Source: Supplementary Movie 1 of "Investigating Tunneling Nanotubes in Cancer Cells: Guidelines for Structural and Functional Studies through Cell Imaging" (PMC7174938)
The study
A review, illustrated with the authors' own imaging, on how to study tunneling nanotubes (TNTs), long thin membrane structures that link cells and hang above the culture surface rather than touching it. It discusses culture conditions, live imaging, cytoskeleton and organelle labelling, and how to tell TNTs from other cell extensions.

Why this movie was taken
It is one of the long time-lapses used to follow cell contacts in living cells without any dye. It shows HBEC-3 cells, a non-tumorigenic human bronchial epithelial line, cultured on glass and filmed by phase contrast (20x dry objective, Leica DMI 6000 video microscope). There is a single greyscale panel and no fluorescent marker, so brightness is optical contrast, not a molecular signal. No treatment is stated for this movie; the paper also uses RASSF1A siRNA in these cells elsewhere. The frame interval and total duration are not given. Scale bar 50 µm.

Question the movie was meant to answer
Do thin connections arise between living cells, and if so, by what cell behaviour?

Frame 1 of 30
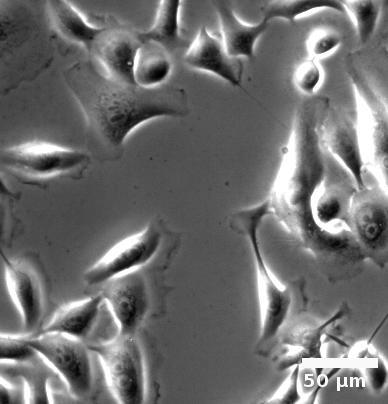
These are bronchial epithelial cells at a density too low for a closed sheet, so each cell has free edge and can crawl. In such cells, actin polymerisation pushes out flat lamellipodia, adhesions grip the glass, and myosin pulls up the rear. Thin links between cells can arise in two main ways: a protrusion grows out until it meets a neighbour, or two touching cells move apart and draw membrane out between them. The movie can separate these by showing what the cells do before a link appears.

The culture is now loosely clustered and apparently motile: many cells are spindle-shaped or polarised, and several bear thin, ruffled margins facing open glass, as beside the lower-left group. Two small, rounded, bright cells in the upper right meet at a narrow point; they are probably daughters finishing division, whose bridge would be a cytokinetic remnant rather than a TNT.

One candidate link already exists. A triangular cell at the top centre tapers into a straight thread, roughly 40 µm long, reaching toward the large spread cell of the right-hand cluster. Its straightness suggests tension, but its origin predates the movie, and phase contrast alone cannot show whether it hangs free, is a retraction fibre stuck to the glass, or is open at both ends.

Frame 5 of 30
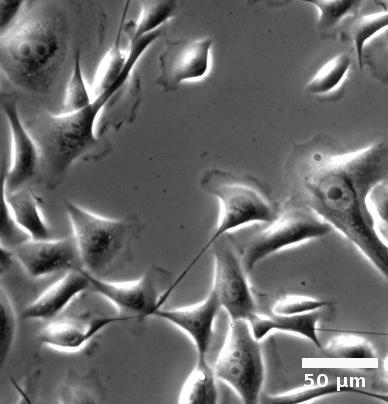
The movie now shows a thin connection being made, and it forms mainly by stretching. The spindle cell atop the lower-left group pushed a broad ruffling lamellipodium toward the right-hand cluster while its rear stayed anchored; the rear also extended a spread foot among its neighbours. As the cell body advanced, the trailing cytoplasm narrowed into a taut process, now about 70 µm long, ending where several neighbours converge. Leading-edge actin polymerisation probably supplies the pull, with rear adhesions to cells or glass resisting it. So far this is better called a stretched tail than a TNT: it begins thick, and suspension or an open membrane junction cannot be judged here.

The first candidate thread disappeared as its triangular cell reshaped and moved away, so it was transient, either broken or retracted. The rounded pair spread and became separate spindle cells, supporting the reading of recent division. A second rounded pair appeared below the right-hand cluster and likewise moved apart, so the cells are probably proliferating as well as crawling. Another straight thread now runs from a lower-right cell beyond the field, its partner unseen.

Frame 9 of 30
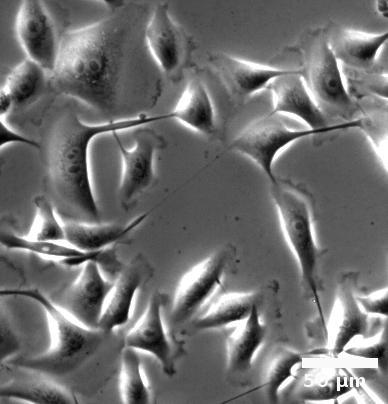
Cells that had been touching are now drawing out connections as they crawl apart. Beside the right-hand cluster, one cell pulled away from the neighbour below it, and their contact lengthened into a taut thread of about 40 µm; it is now slightly shorter, with a small bright bead on it. No outgrowing protrusion preceded this thread, so it supports membrane drawn out at a retained contact, probably under lamellipodial pull.

The earlier stretched tail has thinned to a faint thread, peaking near 100 µm, so "tail" no longer describes it well. Its line also swung sideways as the cells moved. A fibre stuck along the glass should not do this, so most of its length is probably suspended. Its ends now appear to meet different cells: a tapered process from the lower-left group and the tip of a spread neighbour. Those cells may have caught the thread, though a replacement link formed between frames is possible. Neither case shows a continuous cytoplasm.

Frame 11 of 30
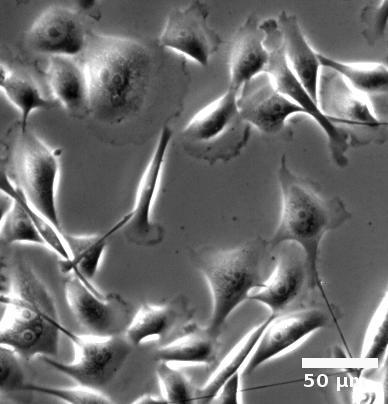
The cells are now making and losing connections in the same interval, and motility drives both. Beside the right-hand cluster, the drawn-out thread lengthened again to nearly 60 µm as its cell crept away, while that cell's opposite contact with the spread cell above came apart, leaving only a pointed tip.

The 100 µm link first grew fainter and then vanished, so it probably stretched to rupture. The tapered process it left behind now touches a neighbouring spindle cell, which had extended a ruffled foot close to it, so a new contact may form here by encounter rather than separation.

The large left-hand cell lost the arm joining it to the triangular cell. The arm's far end thinned before the contact failed, and a small bump from the arm now appears to sit on the cell edge, suggesting contractile retraction.

Two straight threads, at the lower left and lower right, now cross neighbouring cells without bending, which supports suspension above the glass. The lower-right one shows about 110 µm, though a moving cell may have uncovered some of it.

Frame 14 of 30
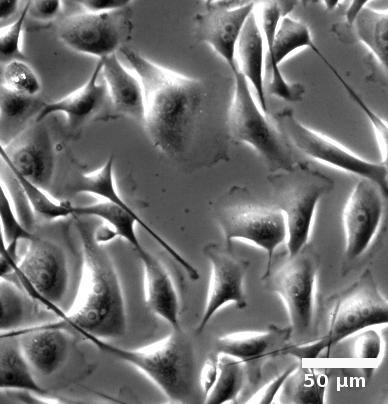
The cells now make thin extensions in two ways: by separating from a neighbour and by growing a process outward. At the upper right, two cells that touched through a short process moved apart and drew it into a thread of nearly 70 µm, thicker toward one partner. The older drawn-out thread in the right-hand group stayed attached as its cell crept on, then detached; that cell now has a smooth rear, and only a straight remnant seems to remain beside the lower-right cell. Tension probably exceeded the strength of the thread or its anchorage.

The contact by encounter suggested earlier did not last: the tapered process retracted almost at once, with rounded lobes appearing near its base. The spindle cell it touched then became a clear case of outgrowth. Its ruffled foot advanced about 40 µm across open glass while the cell body shifted about 25 µm the other way, leaving a thin shaft about 70 µm long that ends in a small foot with no visible partner. Actin-driven protrusion at the foot is the likely motor. Thinness and straightness therefore do not identify a TNT.

The lower-left thread thickened, became uneven and swung across its neighbours. Cytoplasm may have entered it, making a cell process more likely than a TNT.

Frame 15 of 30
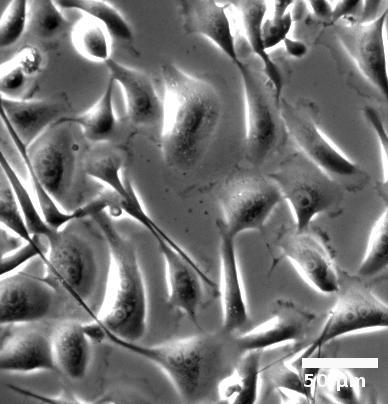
The thread drawn out at the upper right has failed, probably by breaking under tension. Its two cells no longer meet: one now bears a short process with a rounded knob, the other a blunt, club-shaped process. Two recoiling ends fit membrane and cytoplasm withdrawing into both partners, although the break itself fell between frames.

The spindle cell's free process did the opposite and kept growing. Its tip advanced a further 15-20 µm, extending the shaft to about 90 µm, while its body moved less than 10 µm and spread a lamellipodium at the other end. Tip advance contributed more than body movement, so this remains outgrowth rather than a stretched tail. A neighbour that elongated into a column moved toward it, so the tip now lies at or beside that cell, its foot reduced. This could be a contact by encounter, but fusion or lasting adhesion is not shown.

The large spread cell at the upper left appears to have rounded up, still holding a neighbour at a narrow point. Mitotic entry is likely, but contraction before detachment would look similar.

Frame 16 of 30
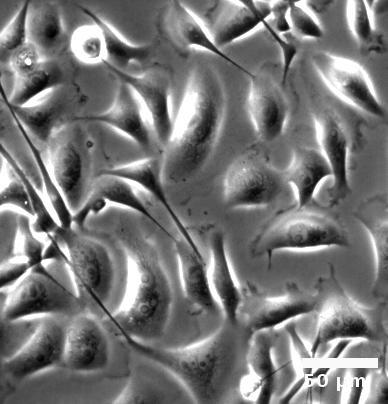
The cells have drawn out two more links by separating, while the outgrown process changed partner. At the top centre, two cells that had shared a broad process moved apart, and the retained contact thinned into a tapered link with about 30 µm of thread. In the central group, an arched cell separated from the spindle cell overlapping it but kept a fine strand, nearly 40 µm long, to the small cell below; overlap beforehand partly obscures the strand's origin.

The spindle cell's process shortened to about 60 µm, largely because its body moved roughly 20 µm along the process toward the tip. The shaft therefore behaves like a leading process into which the cell body follows. Its tip no longer reaches the columnar neighbour and now ends at the apex of a small elongated cell. The columnar neighbour detached from the spread cell above and contracted into a spindle, so any adhesion there was weak or brief.

The long lower-left process thinned and lost its swellings, probably because cytoplasm drained out or stretching redistributed it. Thickness is therefore reversible and a poor guide to identity.

The rounding upper-left cell is now nearly spherical, strengthening the mitotic reading, though chromosomes cannot be resolved.

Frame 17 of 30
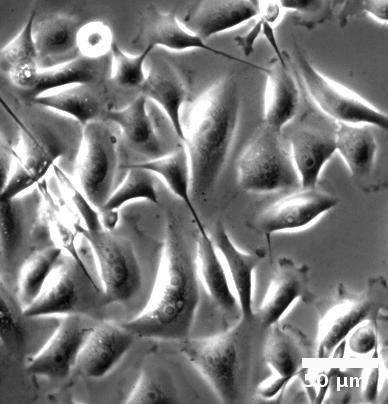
The cells are pulling their links in opposite directions: some fail while another lengthens. The long lower-left process no longer reaches the spread cell at the bottom centre, which has lost the arm that met it, and the group at its other end now contains thick, bright cells. Release of tension followed by actomyosin recoil could explain both, although the break itself is unseen. Above that group, one of two thick processes has thinned to a straight thread crossing a cell without following its outline, which suggests suspension; stretching or cytoplasm moving into the group could have thinned it. The other can no longer be traced and may have contracted into the bright mass.

The arched cell's new strand is already gone, leaving a pointed corner, so that link was brief. By contrast, the top-centre link lengthened to nearly 50 µm as its partners separated, so its attachments still hold.

The spindle cell's process shortened to about 35 µm, and its tip still meets the small elongated cell's apex, though overlap could look like contact. The upper-left cell remains spherical, without visible division.

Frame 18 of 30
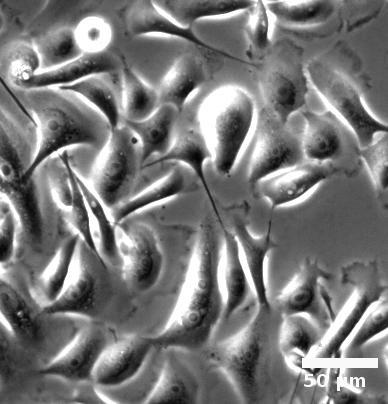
The cells now show a link forming by encounter. The lens-shaped cell on the right trailed a short thread that ended free, about 5-10 µm from the arm of the neighbour below. That neighbour has moved toward it, and thread and arm now look continuous over roughly 20-25 µm. A trailing process can therefore gain a partner late, although fusion is not shown.

The spindle cell's process still ends at the small elongated cell's apex, at about 40 µm, after both shifted about 11 µm. Most of the population streamed the same way by a similar distance in this interval, so moving together says little about adhesion; the contact has simply persisted.

At the left, the straight thread no longer runs into the group: its visible segment stops at the edge of a spread cell, and the thick cells have become slender spindles. Their swelling was thus temporary, probably recoil followed by respreading.

The large spread cell at the upper centre has contracted into a thick teardrop, by rear retraction or early mitotic rounding. The spherical upper-left cell has still not divided, and it stayed nearly in place as the crawling cells passed, as expected of a rounded cell with little traction.

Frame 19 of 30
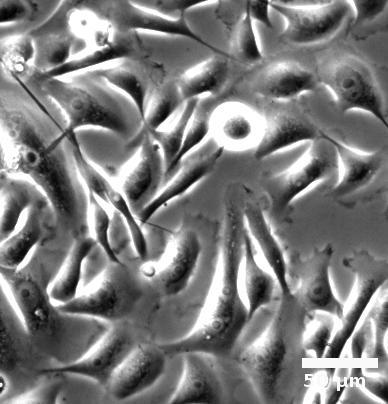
The cells lost both encounter contacts, showing again that meeting a neighbour seldom secures a lasting link here. The spindle cell's process no longer reaches the small elongated cell, and the lens-shaped cell no longer shares a thread with the cell below, which narrowed into a spindle. Adhesion at these tips was probably too weak to resist retraction.

Separation made another strand: the crescent-shaped cell moved away from the slender group it had bordered, leaving a straight thread of about 20 µm. Which slender cell holds the other end is unclear.

At the left, the straight thread now lines up with a spindle cell's apex where it crosses the spread cell's arm. It may have regained a partner, but crossing could look the same.

The teardrop cell has become spherical, favouring mitotic rounding over rear retraction. The earlier sphere at the upper left is now two unequal, irregular lobes; division is possible, but so is blebbing death, so its mitotic reading remains unconfirmed.

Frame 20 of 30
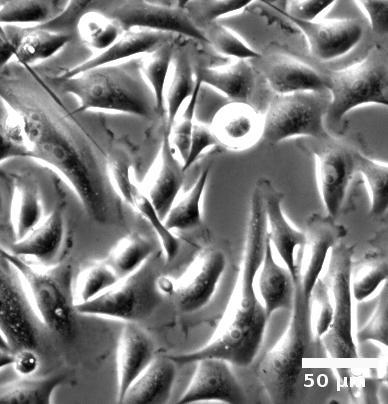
A cell is now lengthening a link by withdrawing its own body from it. At the left, the spindle cell's long upper arm has shortened, yet the thread crossing the spread cell still runs to its new, lower apex. The visible span grew from about 50 to nearly 90 µm. This favours the real attachment left open earlier, with cytoplasm probably draining from the arm as tension drew it thin; its straight course across the spread cell suggests suspension.

The slender cell below probably released its upper hold and contracted toward its lower end, where a short, plump cell now lies; division of the club-shaped neighbour is an alternative. The crescent cell's strand persists at about 20 µm. By contrast, the top-centre partners have come close again and their free thread is no longer visible, so a link may disappear without breaking.

The central sphere remains undivided. The upper-left lobes look compact again, within one bright halo, so neither division nor death is established.

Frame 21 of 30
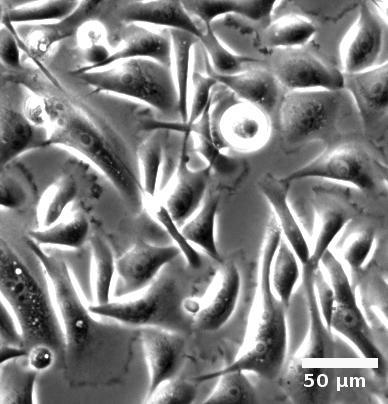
The cells are still drawing out the long left-hand link. Its lower attachment moved roughly 30 µm farther along the thread's line, so the path is now about 150 µm if continuous; the spread cell obscures its middle and its upper anchor lies out of view. The thread now heads for a thick, bright mass where the spindle cell's upper arm lay, which fits cytoplasm and cortex contracting toward the body, although a neighbour overlaps there. It again forms by withdrawal, not outgrowth.

The crescent cell's free strand has given way to a tapered process from the slender neighbour, whose tip now reaches it. Either that cell extended along the strand or the two came closer and cytoplasm entered it.

The two plump cells below have flattened together, one into a spindle and one into a spread cell. Neither came from a visibly spherical cell, unlike the mitotic cells here, which stay round over several frames, so contraction followed by respreading fits better than division. Nearby, a cell has spread a broad ruffled lamellipodium onto open glass. The central sphere remains undivided, and the upper-left lobes remain unresolved.

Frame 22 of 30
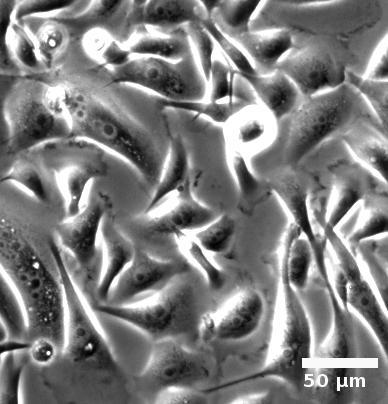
The cells have now released several links, the longest included. The roughly 150 µm left-hand path no longer crosses the spread cell, and the bright mass at its lower end has resolved into separate cells, leaving a slender cell with a blunt upper end. Rupture or detachment followed by recoil fits, though the failure itself is unseen. A short frayed strand lies just above that slender cell, so part of the link may survive there.

The crescent cell has also lost its partner. The slender neighbour withdrew its tapered process and became compact, while the crescent cell contracted into a thick oval, so adhesion probably yielded to actomyosin tension.

At the lower right, two arms that had converged on one process have separated: one still runs into it through a narrowing neck, while the other ends against a different cell. The lens-shaped cell beside them lost its pointed tail and shortened to an oval, by retraction or early rounding.

By contrast, the tall cell's lower tail stretched by about 10 µm. The central sphere remains undivided.

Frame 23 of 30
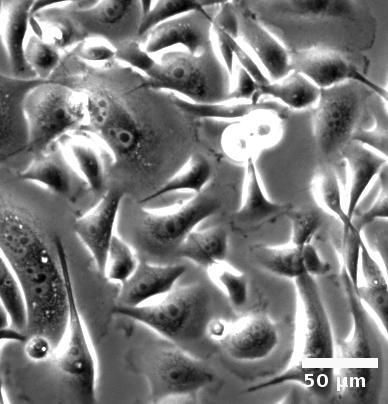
The central cell has divided, settling its earlier rounding as mitotic. Two similar, still-rounded daughters now press together where one sphere stood, each with a dark centre that may be chromatin. An actomyosin ring presumably made the furrow between frames. Any thin link left between them would be a cytokinetic bridge, so it should not be counted as a TNT.

The cell below still points into the edge of the dividing pair while spreading a broad lamellipodium the other way, drawing its upper end into a point. Either it kept its contact through the neighbour's division, or its tip is held by something hidden in the daughters' halo.

At the lower left, a cell's body moved about 15 µm from its nearly stationary tail tip, thinning the tail along roughly 45 µm with no clear partner. The tall lower-right cell instead shortened its tail and dragged the tip some 30 µm, so its anchorage slipped.

The compact upper-left cell has flattened into a spindle, arguing against death, though division remains unproven.

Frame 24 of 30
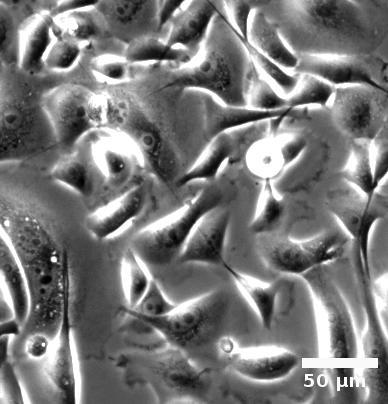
The two daughters are leaving mitosis at different rates. One remains nearly spherical, while a smaller, flattened body beside it, probably its sister, has a broad ruffled margin facing open glass. That fits renewed Rac-driven actin protrusion and adhesion as mitotic cortical tension relaxes. No thin bridge is visible, but the sphere's halo could hide it.

The cell below still reaches the sphere's edge by a narrow neck, although its own broad lamellipodium has collapsed and its body has become compact. A similar strand leaves the sphere on the far side, so the neck may be a contact with the sphere or part of a thread passing it.

Nearby, a triangular cell and the small cell below it, previously touching at a point, moved apart and now share a tapered process of about 15-20 µm. A faint straight line crosses the triangular cell in the same direction, so their separation may have exposed an existing thread rather than drawn a new one. The small cell spreads a ruffled edge away from this link, a likely source of pull. The tall lower-right cell's tail is no longer visible, probably retracted after its tip slipped. The lower-left tail still has no clear partner.

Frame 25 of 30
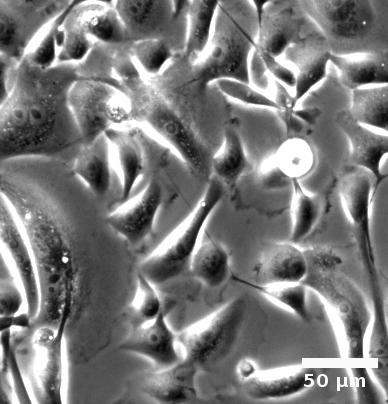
The cells are stretching one link while exposing another. The formerly triangular cell contracted to an oval as the small cell below moved about 15 µm away, and the process between them thinned and lengthened to roughly 25 µm. Contraction on one side and crawling on the other probably both pull.

The oval's retreat leaves a straight thread crossing it, nearly aligned with a segment beyond the elongated neighbour. If continuous, the path to the small cell is about 100 µm, with a bend at the oval's edge. The two-cell link is therefore probably part of an older, longer one, held or merely touched by the oval; its hidden middle leaves this open.

The sphere and the cell below shifted together by about 20 µm and the neck between them persists. Much of the field streamed the same way, so this alone does not show adhesion, and a strand still leaves the sphere's far side. The probable sister now lies on the opposite side, with ruffles facing that way, so its identity is uncertain.

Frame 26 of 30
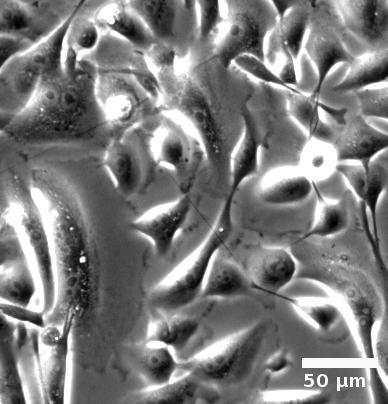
The cells now hold the older link while drawing out a new one. The thread is continuous where it crosses the elongated cell, without following its outline, so it probably passes over that cell. Beyond it, the oval has respread into a triangle whose corner meets the link to the small cell. That segment is now about 30 µm, and the small cell again has a broad margin on its far side, a likely source of pull. The persistent bend at the oval's corner suggests sideways anchorage, or two links meeting there, rather than one freely hanging tube.

The elongated cell and its upper neighbour are stretching their contact into a narrow neck as the neighbour extends a long process the opposite way.

The sphere's probable sister is now a smooth, thick oval pressed against it, so its respreading has reversed and its identity is still uncertain. The cell below keeps its neck to the sphere's edge, now longer and thinner, and has a new tapered process on its other side. A strand still runs from the sphere's far side to the cell above, so neck and strand may be parts of one thread.

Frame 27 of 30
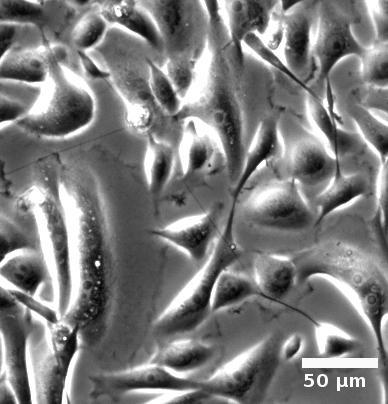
The central daughters are respreading together. The sphere has flattened beside its probable sister, and a strand of about 5 µm now spans the gap between them. This strengthens the sister reading and may be a cytokinetic bridge, although a retraction fibre is possible.

Flattening also exposes a thread that the mitotic halo had hidden: it runs from the cell below straight past the former sphere to the cell above, over roughly 65 µm. The neck and far strand seen beside the sphere were probably its two visible ends, so the dividing cell need not have held either.

At the left, the large spread cell has apparently contracted into a thick, smooth crescent, yet the straight thread near its margin stayed, now exposed for about 80 µm. Contraction revealed this link rather than made it.

By contrast, the triangular and small cells moved apart, stretching their link from about 30 to 45 µm. Its slight curve suggests lower tension or a local hold along its length.

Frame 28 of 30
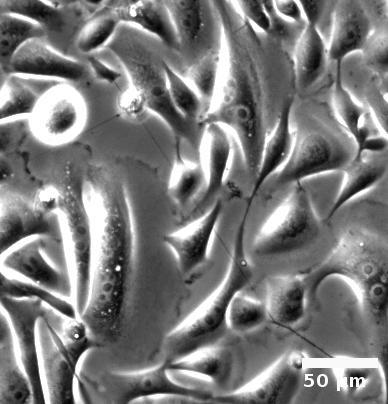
The large left-hand cell is probably entering mitosis: its contracted crescent has become a bright sphere, so the previous note's contraction was likely the start of rounding. The thread beside it now shows only about 20-25 µm, at a steeper angle, from a dark knob near a granular body to the sphere's halo. Its far segment has gone, so it probably detached or broke and shortened, though the sphere may hide or hold the other end.

Near that body, a small cell moved away from the spread cell above and drew their contact into a neck. A fainter, straight thread of roughly 30 µm appeared alongside. It lines up with the older thread beyond the triangular cell, so the small cell may have uncovered it rather than made it.

The central daughters continue to respread. One has flattened broadly, while the other tapers to a point against it, consistent with a persistent attachment under tension, but not proof of a cytokinetic bridge.

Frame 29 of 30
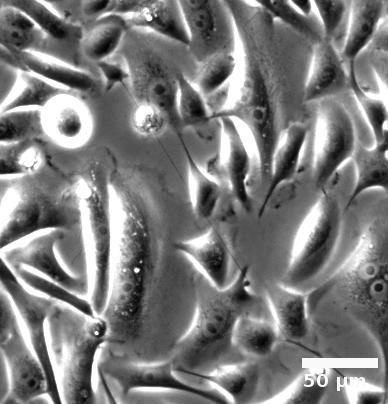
Tension has parted the elongated central cell from its upper neighbour. Both withdrew from the neck, leaving a gap of about 35 µm between two pointed tips. The upper cell lost its far process and thickened, while the lower one flattened into a broad body; rupture or detachment followed by recoil fits, though the failure is unseen.

The older thread now meets the lower cell's remaining tip, with a small knob beside it, and the cell has drawn into a point there. This weakens the earlier idea that the thread merely passed over that cell: local adhesion is more likely. From the granular body to this tip, its visible segments align over roughly 105 µm, although the small cell hides part of the path.

That small cell also moved away from the spread cell above, stretching their neck into a thin tapered link of about 25 µm. Near the mitotic-looking sphere, the shortened thread has gone, while the sphere remains undivided. The presumed daughters still meet at a point although the broader one has thickened.

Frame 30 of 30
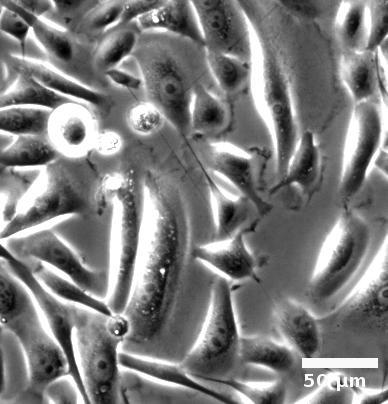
Crawling cells are still stretching their links, and the older thread has lost one holder. The small cell moved farther from the spread cell above, lengthening their link from about 25 to 35 µm while both ends held. The lower cell withdrew its pointed tip from the thread and became a tapered column, so its adhesion there was temporary.

A fine strand of about 25 µm now runs from the triangular cell's corner to another neighbour. It aligns with the thread at the granular body. One path of roughly 140 µm is possible, but the small and triangular cells hide its middle, and a new, separate strand would look similar. The triangular cell also sends a ragged process toward the elongated cell above, perhaps beginning an encounter.

The mitotic-looking sphere remains undivided. Overall, the movie shows thin links arising mostly when touching cells separate. One process clearly grew out across open glass before gaining a brief contact, other encounters were occasional, and breakage was frequent. Phase contrast cannot show open cytoplasm, so calling these links TNTs remains provisional.

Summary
These bronchial epithelial cells crawl singly and in loose groups, repeatedly making and losing contacts. Open glass fell from roughly 40% of the field to about 10% or less by frame 20. From about frame 12 most cells streamed one way, typically near 10 µm per frame, while rounded cells moved much less. Ruffled margins imply actin-driven protrusion; retained adhesions and contractile rears probably supply the opposing tension. Times are frame numbers because the interval is unknown.

By frame 5, a spindle cell had stretched its tail, which reached nearly 100 µm by frames 8-9 and vanished by frame 11. Separating neighbours drew out further threads at frames 9, 14, 16 and 19, most of them short-lived. Between frames 11 and 15 another spindle cell grew a thin process outward; its tip lay beside one neighbour at frame 15 and met another at 16-18. These and other tip contacts (11, 18) were soon lost. A withdrawing cell lengthened a left-hand link at frames 20-21, and its long path was gone by frame 22. From frame 23, cells crossed, held or uncovered an older thread while drawing out or exposing shorter links.

Cells also proliferated: rounded pairs separated near the start, and the central cell, spherical from frame 19, appeared as two daughters at frame 23. Another probable mitotic sphere, first seen at frame 28, remained undivided at the end.

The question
Thin connections do arise between living cells, and the best-supported behaviour is separation: touching cells move apart while a retained contact stretches into a thread (frames 9, 14 and 16; again 28-30). The lengthening link at frames 24-27 may partly be an older thread being exposed. Withdrawal of a cell body can lengthen an existing link (20-21).

Outgrowth also occurs. Between frames 12 and 15 one process tip advanced about 50 µm over glass while the body moved less than 20 µm the other way; it then met a neighbour, but the contact was lost by frame 19. Both routes, protrusion and dislodgement, are described for TNTs [PMC13237313]. Outgrowth here ended in a foot, and the body later followed the process, so it resembles a migratory leading process more than a TNT.

Straight threads crossing cells suggest suspension, and fixed and live imaging elsewhere shows HBEC-3 TNTs passing above other cells and reaching up to about 170 µm [PMC6180646]. Phase contrast here does not establish suspension along the full length, membrane continuity or cargo transfer, so identity as TNTs remains unproven.

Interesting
First, the long lower-left process thickened and swelled at frame 14, then thinned by frame 16. Cytoplasm may enter and leave such processes, so diameter may report state rather than type. I am moderately sure of the change, less of its cause. Membrane and cytosol dyes, microtubule labelling and rapid three-dimensional imaging could test it.

Second, an older thread seems to be held temporarily by cells it passes: it bends at one corner (frames 25-26), and a cell tip meets it at frame 29 then withdraws by frame 30. It points at the small cell that held the lower end of the left-hand link, so it may be that link's surviving part. I have low to moderate confidence. Mosaic membrane labelling, cadherin imaging and laser cutting could test this.

Third, some large spread cells contain paired round bodies, each only about 5-8 µm across (upper left at frames 6-10, left at 20 and 25). They could be two nuclei or two prominent nucleoli in one nucleus. The upper-left cell can be followed to the central sphere that gave two daughters, so whatever the pair is, it did not prevent division. I am moderately sure of that lineage and unsure of the structures. Nuclear and nucleolar reporters with lineage tracking would distinguish these.

